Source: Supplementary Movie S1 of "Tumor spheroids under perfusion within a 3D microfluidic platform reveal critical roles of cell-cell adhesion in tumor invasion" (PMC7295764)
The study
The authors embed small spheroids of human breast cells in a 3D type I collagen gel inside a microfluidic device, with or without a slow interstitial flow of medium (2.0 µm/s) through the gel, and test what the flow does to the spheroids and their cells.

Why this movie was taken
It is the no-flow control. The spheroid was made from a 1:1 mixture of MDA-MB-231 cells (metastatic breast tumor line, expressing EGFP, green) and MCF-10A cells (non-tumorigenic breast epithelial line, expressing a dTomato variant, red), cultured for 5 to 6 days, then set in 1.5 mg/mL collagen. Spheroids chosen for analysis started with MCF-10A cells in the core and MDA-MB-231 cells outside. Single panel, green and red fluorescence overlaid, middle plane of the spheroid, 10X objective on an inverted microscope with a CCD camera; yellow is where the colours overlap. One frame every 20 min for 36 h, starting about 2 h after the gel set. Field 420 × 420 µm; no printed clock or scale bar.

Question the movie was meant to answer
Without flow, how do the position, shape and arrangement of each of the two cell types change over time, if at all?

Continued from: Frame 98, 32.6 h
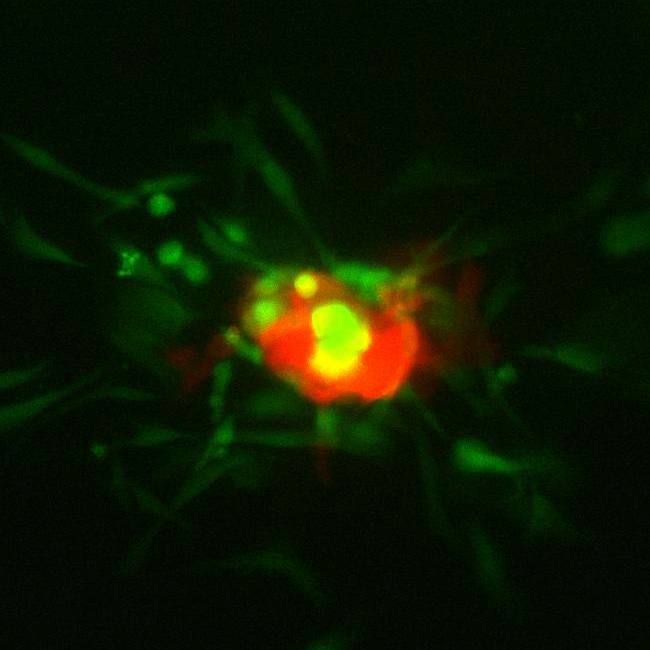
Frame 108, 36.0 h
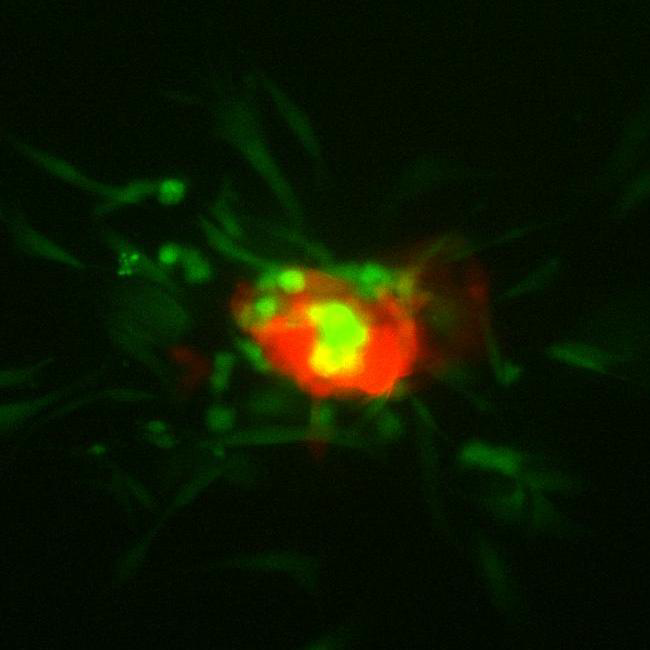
A second MDA-MB-231 cell probably divides outside the spheroid, so these cells proliferate as well as disperse without flow. Below the core's flank, a spindle rounds into one body by 35.0 h and becomes two small bodies about 10 µm apart by 36.0 h, though fragmentation is not excluded. Of the earlier daughters, one stays round while the other becomes irregular, probably respreading. The large distant cell has left the field or focus.

MCF-10A cells keep a broad collective front on one flank. The two dim areas merge into a single smooth-edged dTomato sheet that still reaches about 45–50 µm past the bright core, so this outgrowth is sustained. On the opposite flank, the dTomato strand splits by 34.3 h: its outer part stays in the matrix, roughly 40 µm from the core, while its inner part joins the margin, perhaps drawn by cell–cell adhesion. Its overlap with the EGFP tip disappears, weakening the engulfment idea. The long lower projection shortens by roughly 15 µm.

The bright core stays cohesive. Its enclosed EGFP cluster becomes more indented, and the rounded EGFP cell above shifts about 10 µm sideways along the upper margin. By 36 h, most MCF-10A cells remain joined, as a mass with one spreading flank, while MDA-MB-231 cells have dispersed individually.

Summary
The system pairs weakly cohesive, migratory MDA-MB-231 cells with MCF-10A cells that in other work adhere through E-cadherin. At 0 h, MDA-MB-231 cells form an uneven coat on a compact spheroid. They extend protrusions by 2.4–3.4 h, move cell bodies outward by 4.7 h and escape singly by 6.1 h. By 12.1 h they are dispersed spindles in many directions. Integrin grip, actin-driven extension and actomyosin contraction probably drive this migration, though these molecules were not imaged. Travel includes pauses, rounding and reversals, with probable divisions at 30–36 h.

The bright MCF-10A core widens along one axis from about 85 to 110 µm by 6 h and about 116 µm by 8 h, probably by spreading, though the changing coat and focus could contribute; it then keeps that width. From about 20 h, MCF-10A cells on one flank spread outward as a dim sheet that stays continuous with the core. Its edge moves from about 24 to nearly 50 µm past the core by 28 h and holds there to 36 h. The whole core shifts about 9 µm toward this flank between 20 and 32 h, perhaps pulled by it. Single escape is rare: one body detaches by 15.1 h and returns by 27.9 h, while two others separate on the opposite flank and are still outside at 36 h.

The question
Without flow, outer MDA-MB-231 cells change from rounded coat cells into individual, elongated, dispersed cells (0, 6.1 and 12.1 h), and some later round again (36 h). MCF-10A cells mostly stay joined, but do not simply hold still: they widen early, send out narrow projections, and later advance as a broad sheet on one flank (20–36 h), with only a few separated bodies. The arrangement therefore changes from an MCF-10A core with an MDA-MB-231 coat to an MCF-10A mass with EGFP-positive cells apparently inside, one spreading MCF-10A flank, and other MDA-MB-231 cells scattered outside.

The movie answers clearly for outer cells, but only partly for the interior, because widefield overlap hides depth. It is one spheroid. A second no-flow spheroid (Movie S5) also keeps a cohesive MCF-10A mass with broad outgrowths, whereas under flow (Movie S2) the MCF-10A mass has loosened into many scattered bodies by about 24 h; single examples cannot prove that flow is the cause.

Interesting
First, MCF-10A cells invade as a sheet many hours after the MDA-MB-231 cells have left. MCF-10A spheroids alone showed no significant change in area over 3 days in collagen [PMC9984376], so departing MDA-MB-231 cells may have opened or aligned the collagen for them. I am confident of the spreading, less of this cause. Collagen imaging, protease inhibition and MCF-10A-only spheroids in the same gel would test it.

Second, an EGFP-positive cluster persists within the MCF-10A outline from 6.1 to 36 h, becoming more lobed after 22.5 h. MCF-10A cells may confine MDA-MB-231 cells, a partial inversion of the starting order. Persistence is clear; enclosure is uncertain. Confocal stacks would test position, and E-cadherin depletion in MCF-10A cells would test confinement.

Third, single MCF-10A escape has mixed outcomes: one body returns to the margin by 27.9 h and may then divide (30.3 h), while two remain outside. Residual adhesion, an unseen tether or collagen recoil could explain the return. Membrane-labelled 3D imaging and laser cutting of any tether would distinguish these.

Fourth, rounding of MDA-MB-231 cells has different outcomes: respreading (10.8 h), probable division (31.0 h) and perhaps death nearby (puncta by 32.6 h). Rounded shape alone therefore cannot indicate a migration mode. Histone and caspase reporters would identify each fate.

